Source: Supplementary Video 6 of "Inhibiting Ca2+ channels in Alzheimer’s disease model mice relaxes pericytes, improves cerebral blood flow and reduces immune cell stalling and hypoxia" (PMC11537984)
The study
The authors use in vivo two-photon imaging and blood flow measurements in mice to ask how pericytes, contractile cells on the walls of brain capillaries, affect blood flow in Alzheimer's disease, and whether calcium channel block changes this.

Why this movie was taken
It is part of the comparison of capillary blood flow in wild-type and Alzheimer's model mice. It shows capillaries in the barrel cortex of a living Alzheimer's model mouse (APP NL-G-F knock-in crossed with NG2-dsRed), probably under urethane anaesthesia. No drug treatment is mentioned for this movie. Green is FITC-dextran in the blood plasma; blood cells do not take up the dye and appear as dark shadows. Red is dsRed, labelling pericytes; overlap of green and red looks yellow. The movie opens with a title card. A clock in seconds is printed (14.5 s in the last frame); the frame interval is not stated for this movie. Scale bar 10 µm.

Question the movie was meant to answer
How does blood move through individual capillaries in this mouse, and does flow differ with position relative to pericyte cell bodies?

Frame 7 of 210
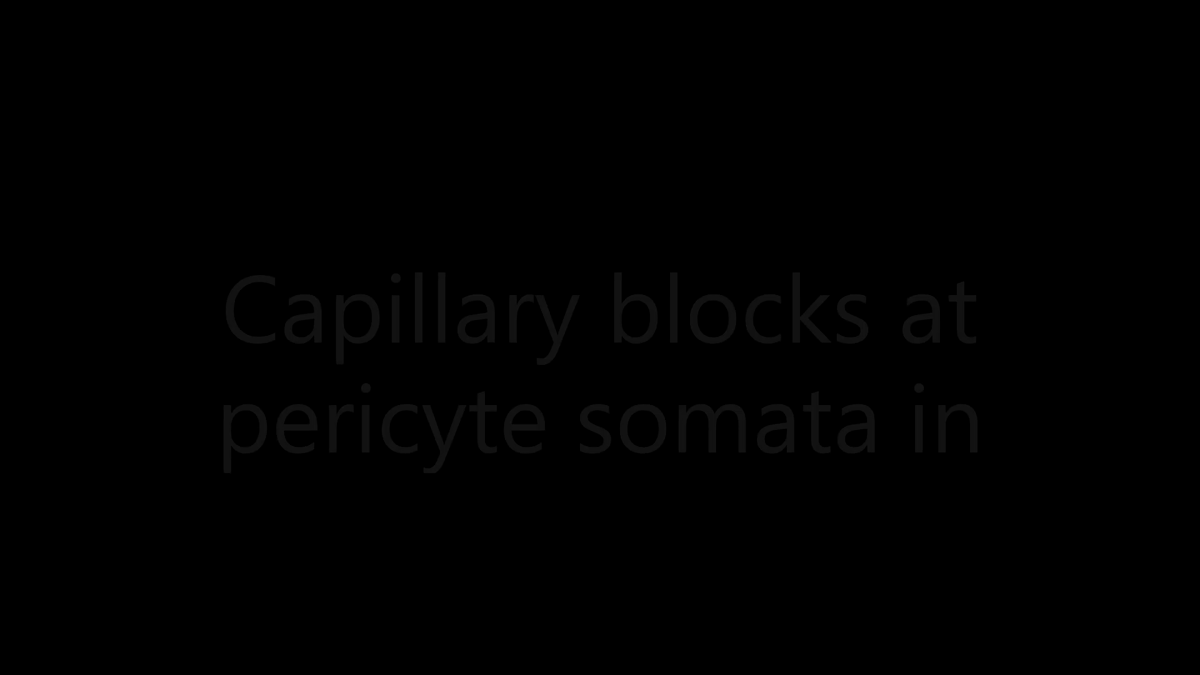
Capillaries in the mouse barrel cortex are endothelial tubes only a few micrometres wide, so red cells must deform and pass in single file, and the larger, stiffer white cells squeeze through more slowly. Pericytes sit on the outer wall, each with a bulging soma and processes running along the vessel. In other work, a rise in pericyte calcium, partly through voltage-gated channels, drives actomyosin contraction. Narrowing there is greatest near the soma, where circumferential processes are densest, and because resistance climbs steeply as diameter falls, a small constriction can slow or trap a blood cell. In Alzheimer's tissue, amyloid β is known to promote this constriction through reactive oxygen species and endothelin-1, and APP NL-G-F mice build up amyloid β without APP overexpression.

The experiment will follow FITC-dextran in plasma, with blood cells as moving or stalled shadows, and dsRed marking pericytes, to ask whether cells stop preferentially beside somata. NG2-dsRed can also label oligodendrocyte precursors, so a pericyte must be identified by its seat on the vessel.

No tissue is visible yet: the title card, "Capillary blocks at pericyte somata in", gives the authors' interpretation, and the state of flow remains unknown.

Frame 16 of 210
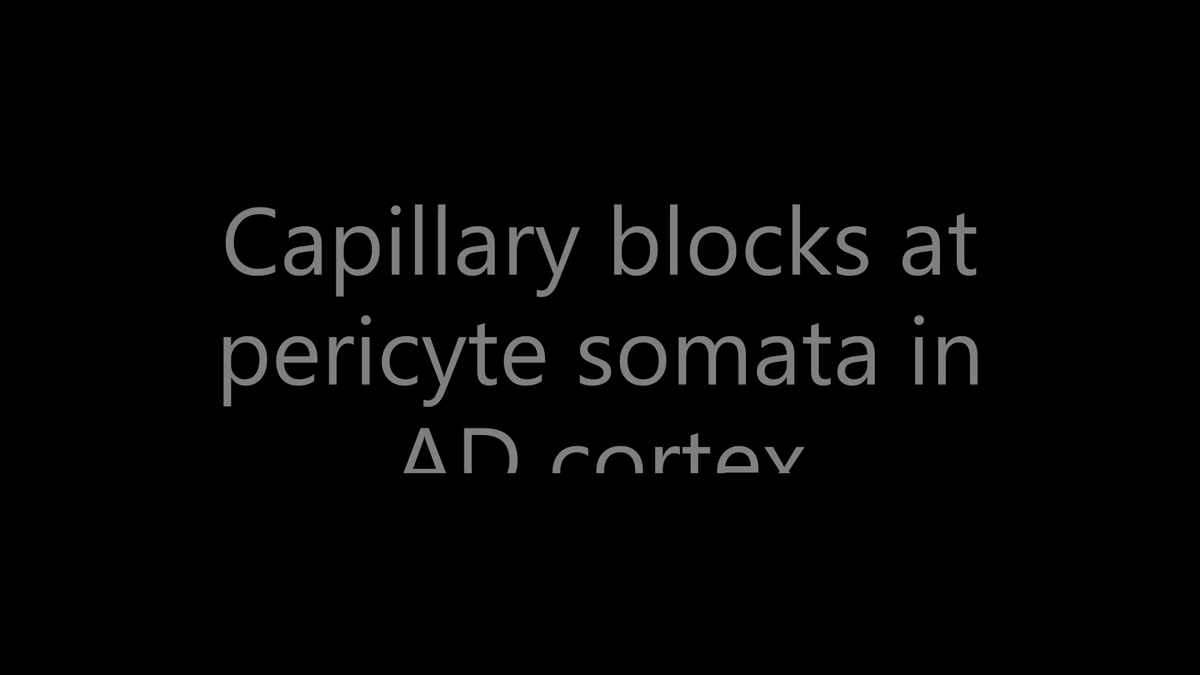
The capillaries and pericytes are still not in view, so nothing about blood flow can be read from this interval. The title now extends to "AD cortex", which names the tissue the authors say the blocks occur in; here that means the barrel cortex of an APP NL-G-F mouse, a model of amyloid build-up rather than the full human disease.

A block at a pericyte would need a blood-cell shadow that stays put beside a dsRed-labelled soma while shadows in neighbouring capillaries keep moving. Even then, position alone would not prove that the pericyte had squeezed the vessel: a neutrophil sticking to the endothelium, or low driving pressure in that branch, could also hold a cell there. A narrowed plasma column at the soma would favour constriction.

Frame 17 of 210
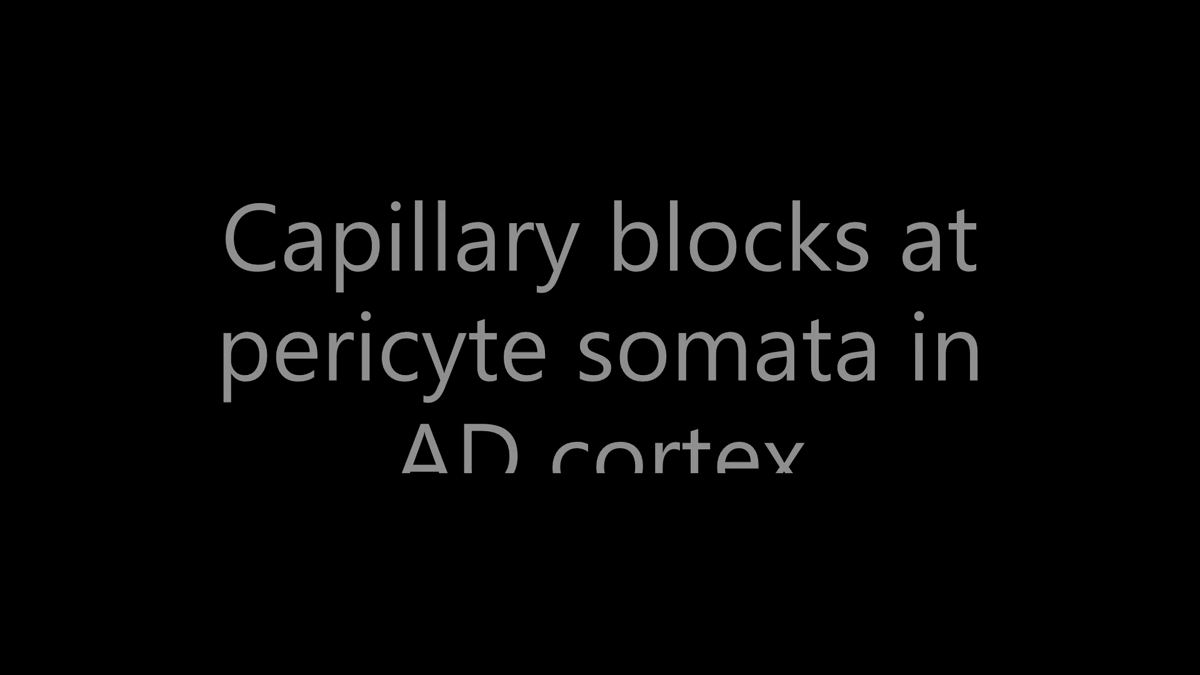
The capillaries, blood cells and pericytes are still hidden behind the same title card, so this interval says nothing new about flow, and the expected blocks remain the authors' claim rather than something the movie has shown.

When the tissue appears, timing will matter as much as position. Red cells in healthy cortical capillaries are known to travel at roughly a millimetre per second, crossing a short segment in a fraction of a second, so they often blur into streaks in two-photon scans. A shadow that keeps its shape and place for several seconds would therefore mean that flow in that branch has stopped or nearly stopped. Brief stalls also occur in healthy cortex, so a single one in this mouse could not by itself be put down to amyloid; that needs the wild-type comparison.

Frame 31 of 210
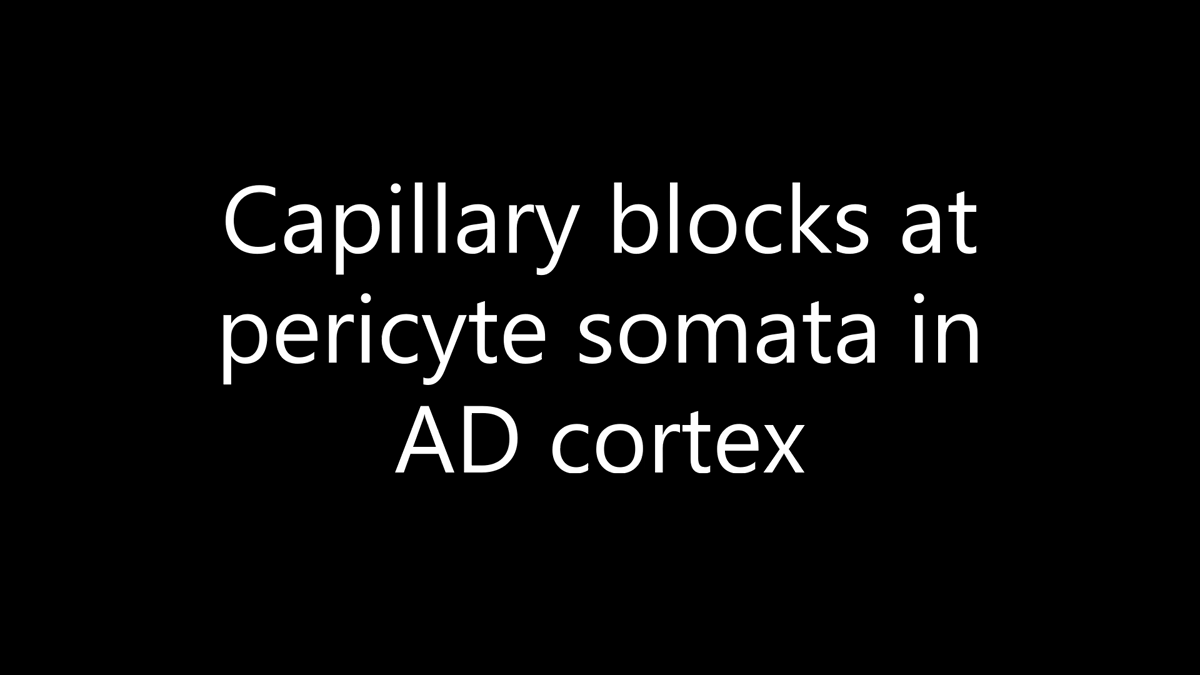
The capillaries and their pericytes have still not come into view: the title card is now complete, and this interval adds no evidence about blood flow in this mouse.

One point will matter when the vessels appear. FITC-dextran reports where plasma is, not whether it is moving, because a blocked capillary stays filled with dye that arrived before the block or still seeps past the trapped cell. A brightly filled vessel could therefore be perfused or stalled, and only the movement of blood-cell shadows can separate the two. Cortical capillaries also form a branching mesh, so in other work a stall in one segment stops flow along that unbranched stretch while blood is diverted into its neighbours. Moving shadows in an adjoining branch would thus be compatible with a local block, and would argue against a general fall in driving pressure.

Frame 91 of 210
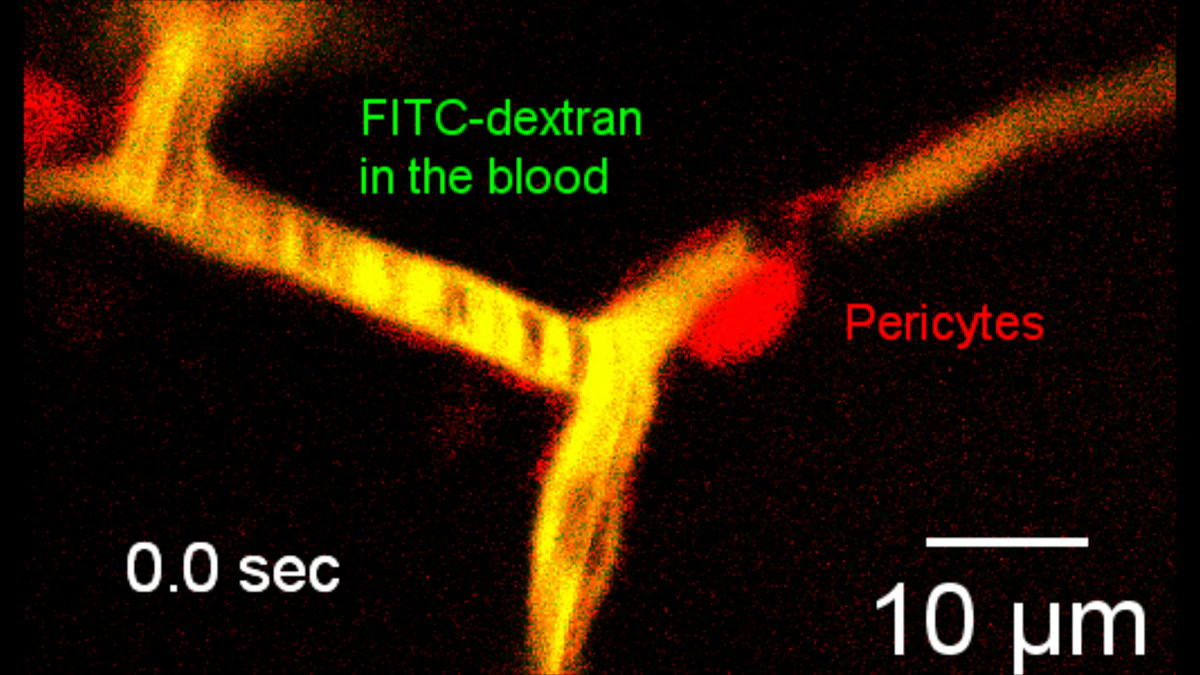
The capillary branch beside the pericyte soma looks blocked as recording begins, while its neighbours appear to be carrying cells. At 0.0 s the FITC-dextran column breaks off at the soma and resumes about 6–7 µm further on, bridged by a thin dsRed-labelled process. This soma sits on the vessel wall, so it is very probably a pericyte and not an oligodendrocyte precursor. The gap is about one blood cell long and its ends are fairly blunt, so a trapped cell excluding plasma is plausible; a squeezed lumen or a vessel dipping out of focus could look similar.

Dye on both sides of the gap is smooth and lacks cell shadows, as expected if no red cells are entering. The branch joining from the other side holds closely spaced transverse shadows and the third limb lengthwise streaks, probably red cells moving during the scan. One frame cannot prove a stall: the gap must persist.

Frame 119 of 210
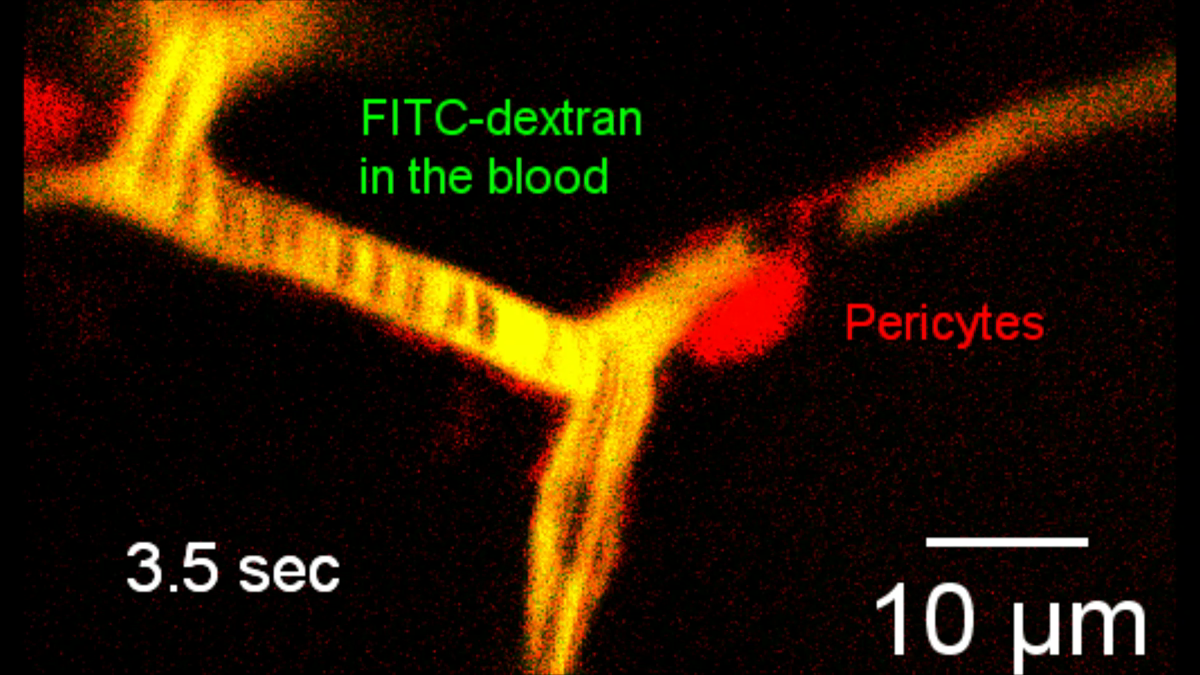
The branch beside the pericyte soma stays blocked through 3.5 s, while blood keeps passing through the other two limbs of the junction. The gap in the FITC-dextran column holds its place and length, and no cell shadow enters the plasma on either side, so this now looks like a true stall rather than a slow cell caught in passing. The dsRed-labelled process crossing the gap stays in focus, which makes a vessel dipping out of plane less likely.

In the open limbs the red-cell shadows are rearranged every half second, and at 1.0 s one limb is almost free of them, probably a plasma-rich stretch between groups of cells. This turnover is too fast to follow single cells or read direction, but it shows that the junction is perfused, so a general loss of driving pressure is unlikely. The pericyte neither visibly tightens nor relaxes: sustained contraction holding a cell would fit, but so would an adherent white cell.

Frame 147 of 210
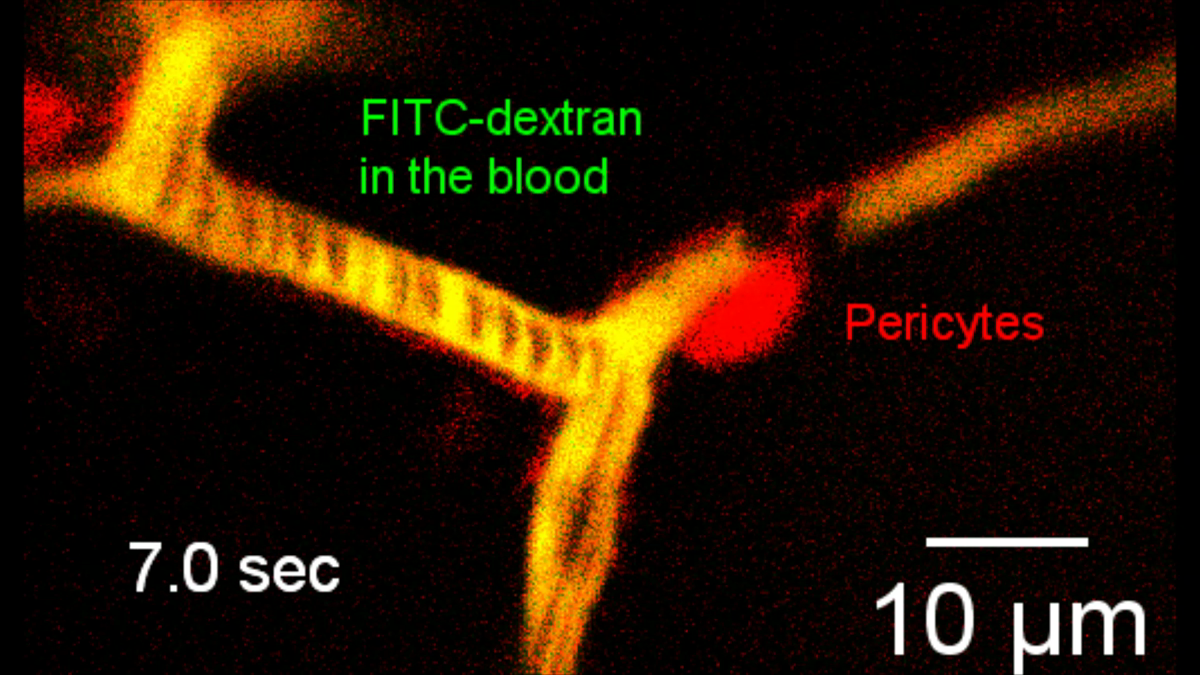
The blocked branch stays shut through 7.0 s, while red cells keep passing between the open limbs. The FITC-dextran gap beside the pericyte soma neither shifts nor shortens, and no cell shadow enters the plasma on either side. At red-cell speeds known from healthy cortex, thousands of micrometres of blood could have passed in this time, so even a slow-moving white cell is now hard to credit unless it is firmly lodged.

In the open limbs, the shadows change spacing at every time point, as expected if red cells pass the junction from one limb to the other and bypass the dead-end stub. The slant of the shadows and their bending at the junction are partly set by the scan, so they do not trace the path of single cells. The stub probably keeps its dye because plasma mixes in from the junction.

The blocked branch is also narrower, roughly 3 µm against 4–5 µm in the open limbs. That would fit pericyte tone, but it could equally be resting anatomy or low pressure beyond a plug. The soma and its process do not visibly change, so no contraction is seen occurring.

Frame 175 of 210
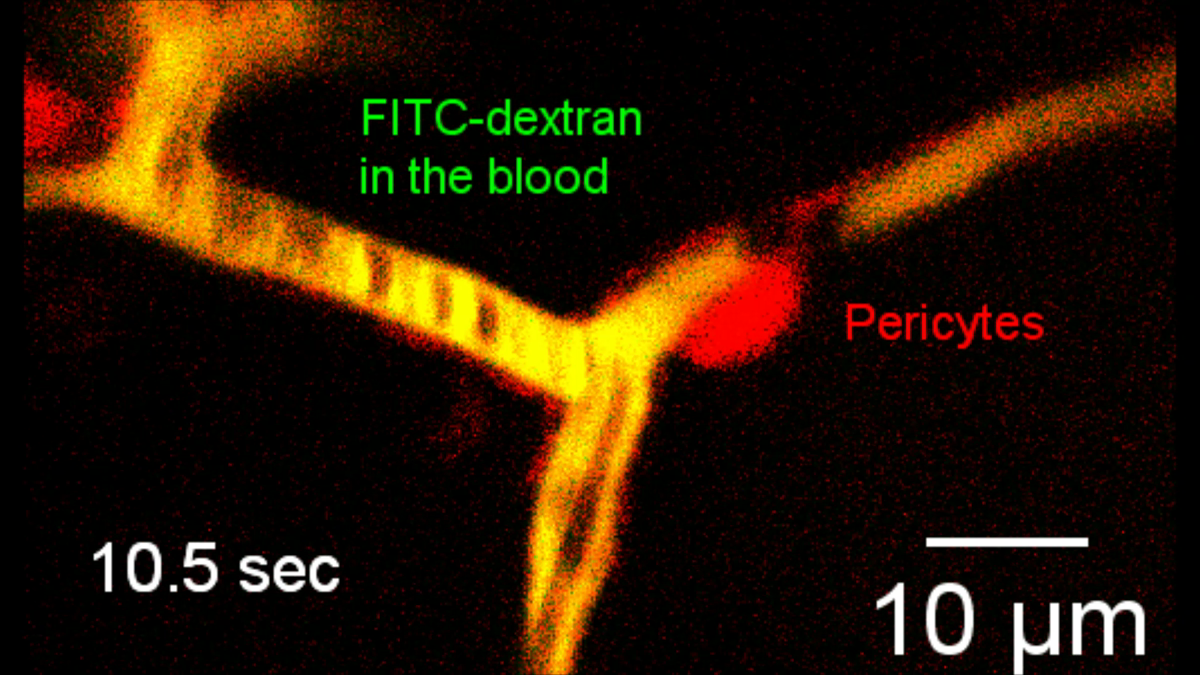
The branch beside the pericyte soma remains blocked at 10.5 s. The FITC-dextran gap keeps the same ends, and because it was there when recording began, this duration is only a minimum. The soma and its process still show no visible change in shape.

The plasma beyond the gap also stays smooth and free of cell shadows. A sudden stop would often strand red cells along the segment, so if this side lies downstream they were probably carried off before flow ceased, or a little plasma still seeps past the plug; flow direction in this branch cannot be read. Either way, this stretch receives no visible red cells, so the tissue around it probably depends on neighbouring capillaries for oxygen. In other work, capillary stalls in mouse cortex lowered the oxygen inside the vessel quickly (PMC12340613).

Red-cell supply through the open limbs stays uneven: a plasma stretch several micrometres long at 9.0 s gives way to closely packed shadows at 9.5 s and a few separated ones at 10.5 s. Such fluctuation is normal in capillaries, and here it neither dislodges the block nor sends a visible cell into the stub.

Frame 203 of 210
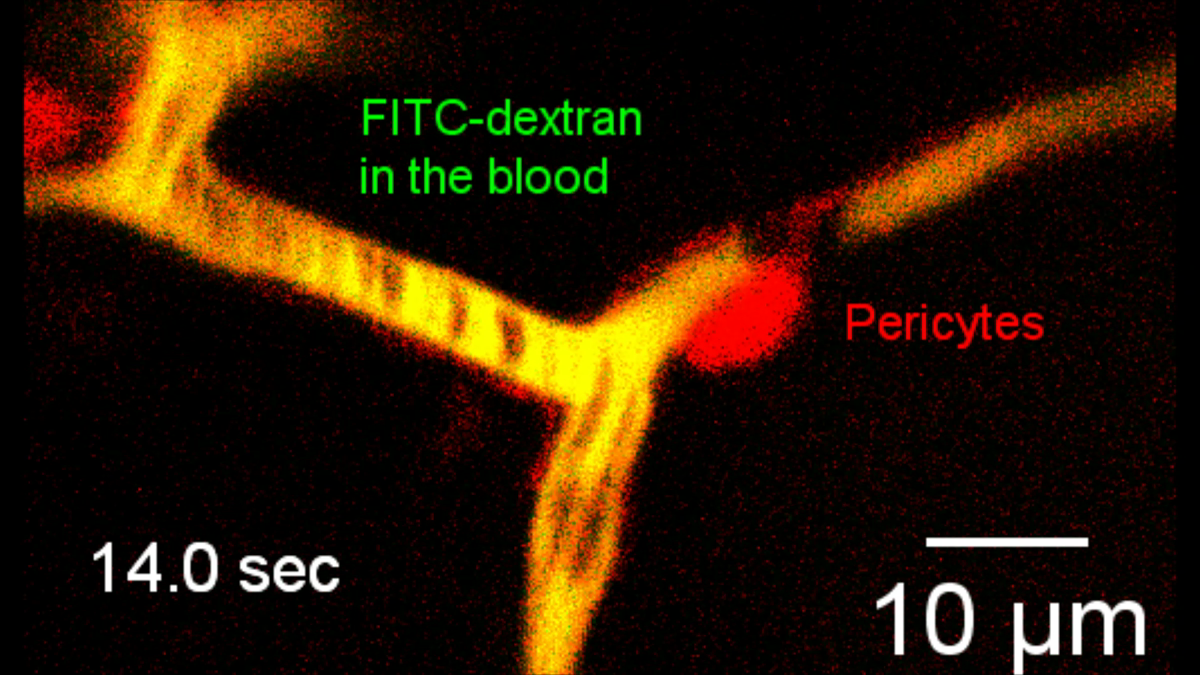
The branch beside the pericyte soma is still blocked at 14.0 s, so the stall has lasted at least the whole recording so far. The FITC-dextran gap keeps its ends, and neither the soma nor its process shows a change in shape beyond flicker, so the pericyte is not seen relaxing.

The open limbs give a useful test. Red cells pass in close succession at 11.0–11.5 s, thin out at 12.0–12.5 s and return at 13.0 s. At 13.5 s they vanish from about 20 µm of the limb, leaving bright plasma up to the junction that ends sharply at a dark band on its far side; by 14.0 s cells are back. A slow white cell with cleared plasma ahead of it could do this: in the authors' companion movie from another Alzheimer's model mouse, labelled neutrophils advance behind such a cell-free stretch. Uneven sharing of red cells at an upstream branch could also produce it. The plasma on both sides of the block shows none of these swings, varying by only a few percent, which supports its isolation from the flow.

The gap holds a dark space between soma and process, which would fit a lodged cell, but without a cell label its identity, and whether pericyte contraction trapped it, remain open.

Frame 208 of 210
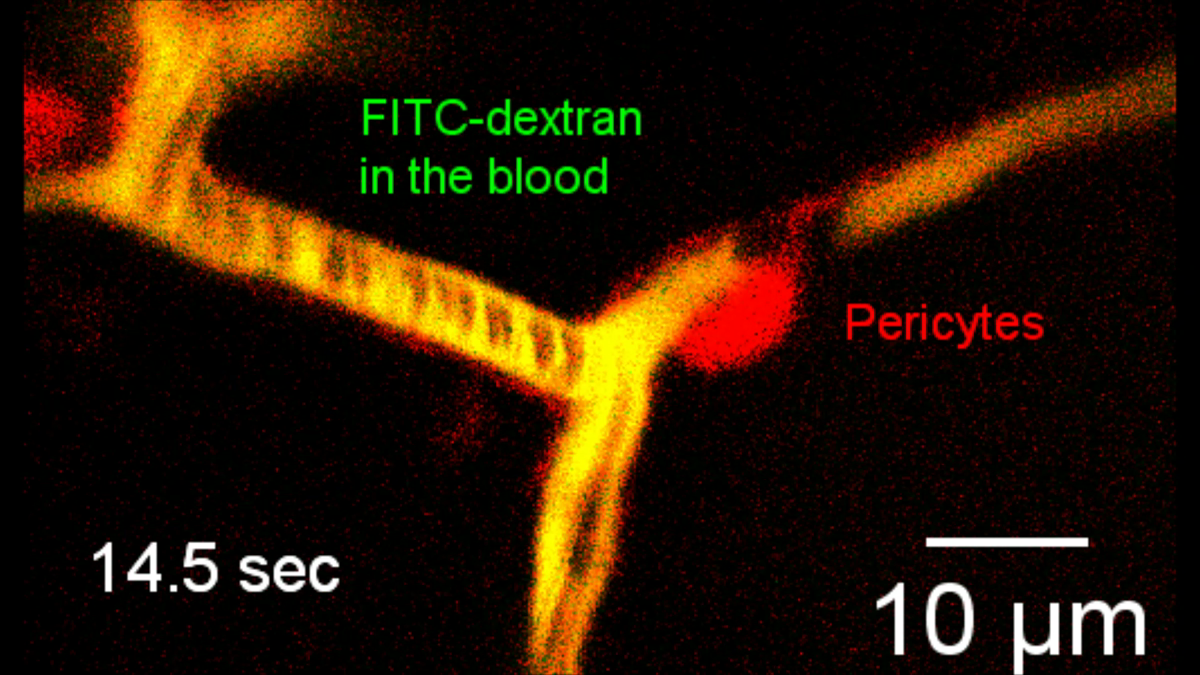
The branch beside the pericyte soma ends the recording still blocked, so the stall has lasted at least 14.5 s. In the last half second, red cells crowd the open limb leading to the junction, where only a few well-separated shadows stood at 14.0 s, and lengthwise streaks in the other limb show cells still passing. The FITC-dextran gap stays in place, and the soma and process do not visibly tighten or relax.

Which side of the gap lies upstream cannot be read. Red cells might be expected to pile up behind a plug on its upstream side, and neither side shows this. The junction could still be the inlet, because red cells reaching the short stub can be swept into the open limb.

The movie therefore shows one lasting block next to a pericyte soma, consistent with local constriction or a lodged cell. Cause, frequency and any link to amyloid need other data.

